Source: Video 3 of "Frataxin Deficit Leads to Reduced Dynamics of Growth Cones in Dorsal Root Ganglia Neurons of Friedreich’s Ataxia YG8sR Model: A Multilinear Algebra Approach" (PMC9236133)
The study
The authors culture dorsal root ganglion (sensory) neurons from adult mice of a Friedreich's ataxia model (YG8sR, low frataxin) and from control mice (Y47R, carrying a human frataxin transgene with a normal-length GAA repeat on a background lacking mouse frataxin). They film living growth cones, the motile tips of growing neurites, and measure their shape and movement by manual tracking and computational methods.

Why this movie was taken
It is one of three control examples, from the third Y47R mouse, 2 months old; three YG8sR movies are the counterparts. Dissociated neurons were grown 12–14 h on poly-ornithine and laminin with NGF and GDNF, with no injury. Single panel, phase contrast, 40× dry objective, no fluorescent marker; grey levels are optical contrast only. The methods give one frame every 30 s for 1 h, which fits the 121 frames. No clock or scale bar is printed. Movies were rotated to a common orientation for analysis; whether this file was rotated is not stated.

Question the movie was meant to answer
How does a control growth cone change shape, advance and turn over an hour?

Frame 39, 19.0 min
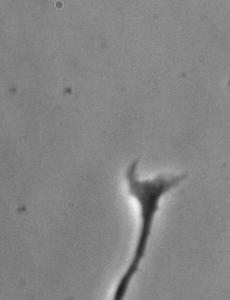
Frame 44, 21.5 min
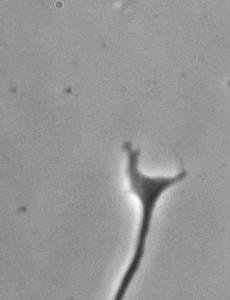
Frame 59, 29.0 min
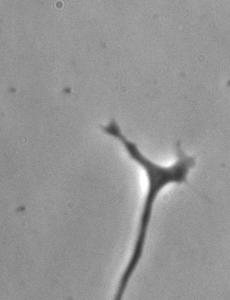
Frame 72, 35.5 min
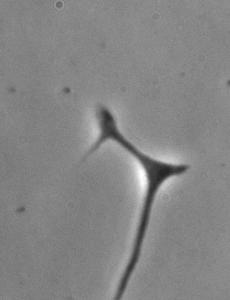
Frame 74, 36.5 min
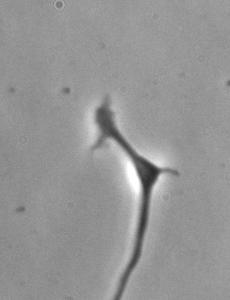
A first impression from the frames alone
The bends in the shaft mark hidden point anchors that show later as threads. Seen: the rear bend of the shaft keeps nearly the same place relative to fixed particles from about 16-17 to 44.5 min. The bead at the end of the rear thread (46-60 min) lies at about that place. A second bend appears as the outer arm is lost (37.5-42 min), and the middle thread that breaks at 46 min ends at about that spot. The shaft between these points is fairly straight. Inference: the cone leaves a few strong point adhesions behind, and they set the polygonal course of the axon under tension. They become visible only when the shaft is pulled off them. The rear one would then be at least 40 min old, while the rear spike's anchorage lasted only about 10 min, so adhesions differ widely in lifetime. The notes treated bends and threads separately. Positions were compared by eye.

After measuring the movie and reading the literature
One axon bend marked a later attachment point
In one film of a growing mouse sensory axon, one steady bend lay within about four pixels of a fixed spot that later showed as the end of a thread, while the other three bends traced in two films moved.

Several tests this idea needs were not done: no adhesion label exists, no thread was cut, chance agreement was not calculated, and my calls ran out before Figures 4-5 and the supplements were opened. This revision rechecks earlier outputs only.

An axon lengthening on laminin is stretched between its tip and the places where it grips. The first reader proposed that corners in the shaft mark hidden grips that later appear as threads. I registered the movie on debris and traced the shaft.

One corner fits. From frame 37 to 85 (18-42 min) the rear corner stays at y=252-260, x=133.5-137.4 in 17 of 17 sampled frames. From about frame 91 a short thread appears there. Its outer edge stays at x=136-138 in frames 94-109 while the shaft beside it moves from 123.0 to 112.1. The thread end is therefore fixed to the dish, 2-4 px from the old shaft midline.

The middle corner fits less well. It slid about 12 px before holding its row, and its thread end was not fixed. Its thread disappears between frames 92 and 93, when the shaft jumps 7.0 px at that row, less above and below it and only 0.9 px at y=288. The pattern points to release at that place, but it is one event and the order of break and movement cannot be resolved at 30 s. Angles around it are noisy: frame 92 is an outlier at both corners, so I no longer claim that load passed to the rear one.

Other measurements also count against the full idea. The shaft below the rear corner was stiller than the corner, so a whole stretch may have been stuck. The third thread has no strong corner. In Video 2, 0 of 2 traced corners stayed still before a thread showed. Overall 1 of 4 traced bends behaved as proposed, in 1 of 6 movies. Videos 1, 4 and 6 do not offer a fair test, and Video 5 was judged by eye. Nothing can be said about genotype.

What is seen is agreement of place, and one jump. That an attachment caused the bend, that the cone left it, and what it is made of are untested.

The text passages and Figures 1-3 that I saw treat cone outline and base movement. Tension, force balance at vertices and substrate adhesion are known from PMC5478281, where vertices are axon-axon zippers. What is left is a single, well-timed example of a bend foretelling a thread end, of modest interest.

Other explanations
1. Continuous adhesion that peels, with the rear bend at the edge of a stuck stretch (about 0.45). For: the shaft below is stiller than the bend, and the second bend slid 12 px. Against: a discrete fixed bead at the bend, and one abrupt jump. It can be true together with stronger points.

2. A set-in shape of the axon, the thread being independent (about 0.08). Against: both bends flatten within minutes of thread lengthening or loss.

3. Chance agreement of bend and bead (about 0.1). One case, bend row uncertain by several px, no formal chance test.

4. Drift, focus or dust (about 0.02). Registration removes drift, and at the 92-93 jump y=288 moved only 0.9 px.

5. A new filopodium from the shaft (about 0.15 for the middle thread, whose end is not fixed). Unlikely for the rear thread.

6. The jump comes from the tip pulling and the thread breaks as a result (about 0.3). The 30 s interval cannot order the two. The peak of movement at the thread's row favours release there.

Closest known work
Nearest opened: PMC5478281 (eLife 2017; passages). Same: axon shafts under tension straighten, vertices shift when force balance breaks, and axon-substrate adhesion enters the balance. It cites Bray 1979, Condron and Zinn 1997, Shefi 2004 and Anava 2009 for junction force balance when the junction is not strongly attached. Differs: its vertices are axon-axon zippers and branches, not substrate points later seen as threads.

PMC4624864 (rat DRG traction force; one passage). Same: tension between discrete adhesion sites and the axon. Differs: the growth cone, not the shaft.

PMC2975647 (not opened; abstract opening): strength of substrate adhesion of adult and neonatal sensory axons measured by towing.

Left as new: one bend whose place agreed with a later thread end.

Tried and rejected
Registration by particle centroid and by three templates was unreliable and was replaced by cross-correlation of the left strip. Rejected: the rear bend as the only still place; every thread marking a bend; transfer of load to the rear bend at frame 93 (rear angle was already 16.6 deg in frame 91); agreement to 2 px (2-4 px on recheck). The Video 2 midline is poor where the cone is broad (frames 46-60), so its first bend is uncertain, and averages blur across the stage jump at frames 100-108. Ten title-and-abstract searches found no paper on bends foretelling thread places, which is weak evidence.

